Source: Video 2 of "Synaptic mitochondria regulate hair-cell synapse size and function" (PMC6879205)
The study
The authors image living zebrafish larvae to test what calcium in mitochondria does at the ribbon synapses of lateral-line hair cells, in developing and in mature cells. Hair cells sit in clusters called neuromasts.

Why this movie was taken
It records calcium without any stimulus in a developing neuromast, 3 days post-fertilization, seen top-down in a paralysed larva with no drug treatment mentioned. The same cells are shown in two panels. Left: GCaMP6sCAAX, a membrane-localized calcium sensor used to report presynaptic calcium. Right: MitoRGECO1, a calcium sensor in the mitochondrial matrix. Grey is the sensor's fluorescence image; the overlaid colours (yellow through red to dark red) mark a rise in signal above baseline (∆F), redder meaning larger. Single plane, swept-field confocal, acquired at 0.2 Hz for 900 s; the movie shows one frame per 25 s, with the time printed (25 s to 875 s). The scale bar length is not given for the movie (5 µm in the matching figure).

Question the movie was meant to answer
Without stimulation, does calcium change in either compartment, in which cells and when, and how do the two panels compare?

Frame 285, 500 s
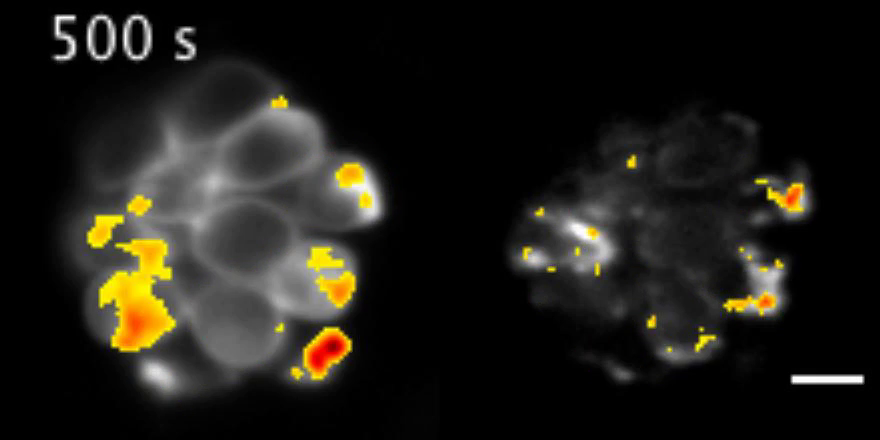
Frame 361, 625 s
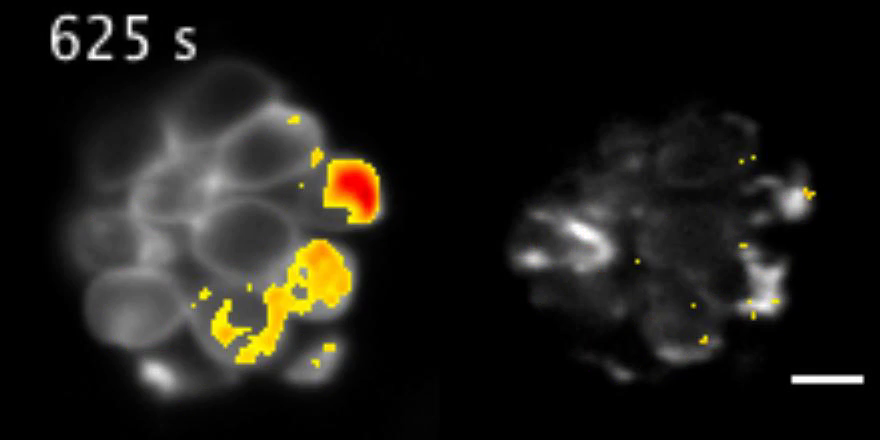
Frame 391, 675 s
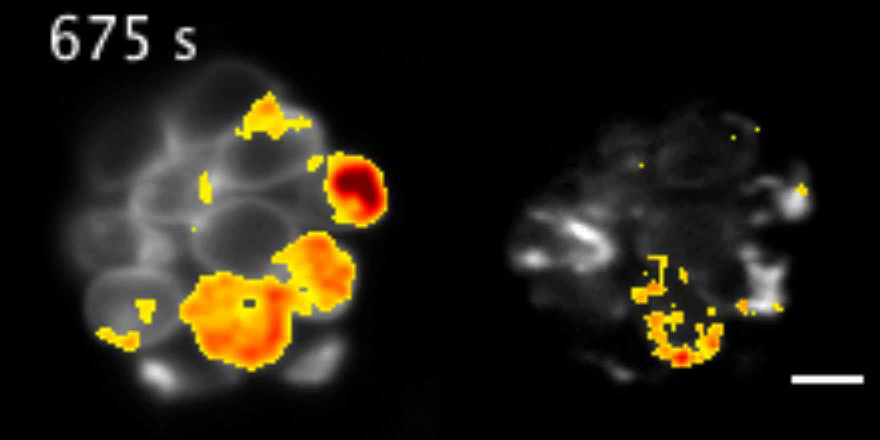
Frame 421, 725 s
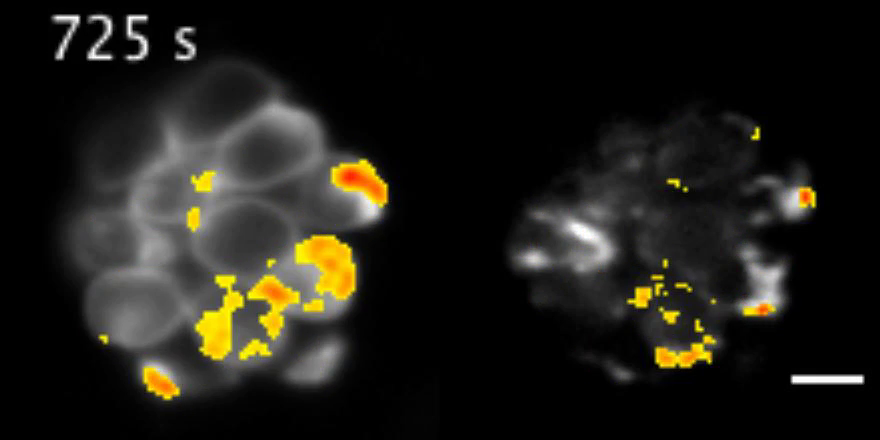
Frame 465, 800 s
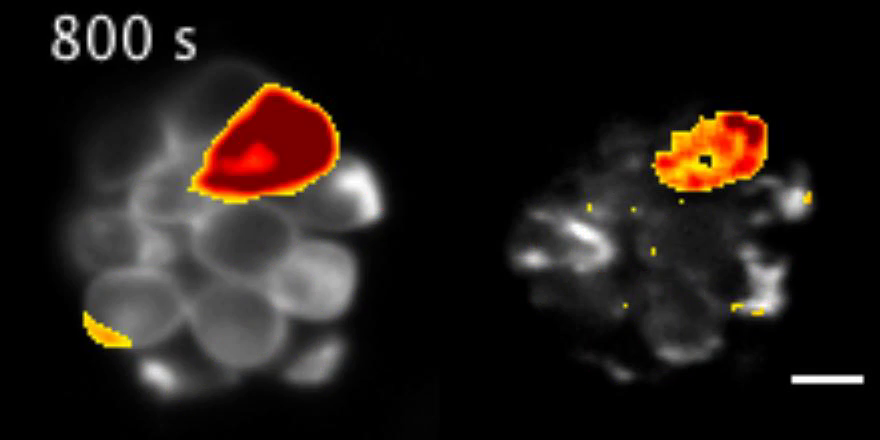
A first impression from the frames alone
Three cells stop loading mitochondria during later membrane bouts while the bottom cell still loads. Seen: before 500 s these three cells show matrix rises with or after membrane bouts, for example the upper neighbour at 350-400 s and the small peripheral cell at 475 s. Later strong membrane bouts (upper neighbour at 675-700 s, small peripheral cell at 575 s, lower neighbour at 675-700 s) leave only matrix flecks or small edge patches, while the bottom cell loads at 650-700 s. Bleaching against a late baseline could inflate early signal but cannot by itself produce the earlier re-rises. Inference: coupling may be adjusted cell by cell over minutes, through bout length, uniporter gating, matrix potential or redox state. Late bouts in the upper neighbour are also more interrupted, so accumulated influx may be what matters.

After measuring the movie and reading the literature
Colour overlay hides late mitochondrial calcium rises
Of three hair cells that seem to stop passing calcium to their mitochondria late in the movie, the paper's own traces show one still doing so fully and one doing so more weakly, while the third cannot be judged.

Hair cells of a 3-day zebrafish neuromast show spontaneous calcium bouts at the membrane, followed by calcium in their mitochondria. The first reader saw three cells (6, 11 and 9) lose the coloured matrix response after 500 s while the bottom cell (10) kept it.

One limit comes first. The overlay alone cannot separate 'stopped' from 'hidden': a model with no late matrix gain fits the blank late stills too. The decision rests on the paper's traces, available for 2 of the 3 cells.

The displayed contrast is real. Among stills with clear membrane colour, matrix colour goes from 18/18 early to 1/9 late in cell 6, 16/16 to 2/7 in cell 11, 11/13 to 0/2 in cell 9, but 14/14 to 5/6 in cell 10. Late membrane bouts are also weaker in the first three.

The display favours such a picture. Matrix changes below 200 are not drawn. Both matrix panels are wholly blank at 575 and 600 s and in no other still, so I infer that the reference image comes from there; cell 9's 575 s bout would then be compared with itself. A bright matrix patch at the left fades below the cut-off after 375 s, although its cell's membrane is uncoloured from 125 to 475 s.

Could unchanged coupling give this result? Fitted only up to 475 s, it keeps cell 11 under the cut-off at every finite fading rate tried (39-151), and cell 9 too (19-72, poor fit). Slow fading leaves cell 10 visible (330-408, against 419). Cell 6 goes against this: the good fits predict 232-263, which should just have been coloured. Without fading, cell 11 should have been visible as well.

The source figure decides what it can. In Figure 4A''', cell 11's matrix follows the late bout fully: 1 of 3 cells contradicts the finding. Cell 6's matrix rises at both late bouts, but less than earlier relative to membrane: it did not stop, but may have weakened. Cell 9 is not plotted. Its one early brief bout, at 125 s, also loaded little.

So a general stop is not supported. A weaker late response in one cell, over two bouts read by eye, remains possible; its cause is untested, and the correction of the matrix traces is not described. The authors report high correlation and do not discuss change with time. Dependence of matrix loading on event size and duration is known in cortical neurons (PMC6872662). No other movie can test repetition.

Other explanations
(1) Coupling switched off cell by cell (uniporter gating, matrix potential, redox). For: overlay contrast in 3 of 3 named cells; zero late gain also fits the overlay. Against: matrix still rises late in 2 of 2 cells with traces. No mechanism was tested. About 4% for a true stop across the three.
(2) Partial loss of matrix gain, or saturation, in cell 6 only. For: smaller matrix than membrane at 2 of 2 late bouts, matrix then staying raised, and the unchanged-gain model predicting slightly more than is seen. Against: 1 cell, 2 brief bouts, by-eye, undescribed trace correction. About 25%; compatible with the main account.
(3) Bout size or duration alone. For: late bouts are weaker in 6, 11 and 9; cell 9's brief 125 s bout loaded little. Against: cell 11's long late bout lacks colour yet loads in the trace. About 12% as sole cause.
(4) Focus drift. Cannot be tested: the grey image is fixed. Traces show no late loss in 11.

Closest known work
Nearest: PMC6879205 (source, opened). Same recording, with traces that contradict a stop in 2 of 3 named cells. Left as new: only the unremarked smaller late matrix rises in cell 6.
PMC6872662 (opened): in mouse cortical neurons in vivo, matrix transients follow cytosolic ones probabilistically, depending on amplitude, duration and frequency. Same: calcium events without matrix events. Differs: neurons, discrete events, CaMKII.
PMC9112283 (opened, selected passages): spontaneous hair-cell calcium in 3-day larvae, with settings chosen to prevent RGECO1 bleaching; no matrix recording in those passages.
PMC6345563 (opened, selected passages): mitochondrial activity in lateral-line hair cells; no bout-by-bout coupling change in those passages.

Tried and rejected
My first model let the fading time constant hit its bound in cells 6, 11 and 9. I repeated it with fading fixed at 300, 440, 900, 1500, 3000 s and none, and with two values for uncoloured membrane pixels: the result for cell 11 holds at every finite rate, for cell 6 it does not. So I withdraw the claim that unchanged gain fully reproduces the contrast. A zero-late-gain version is not excluded by the overlay. The 440 s fit to the left patch is not a clean bleaching rate. No-fading fits early data worse in 6, 11 and 9, about equally in 10. Other cells: cell 8 has matrix colour in 5/6 early and 0/3 late membrane-active stills, but its box takes in cell 3's bright mitochondria; cell 12 0/6 and 0/2, so it never showed clear loading; cell 5 3/5 and 2/5, with full loading at 800-825 s. Cell 8 and the 675-700 s stills of cell 5 could be counted for the first reader. Trace amplitudes were read by eye.

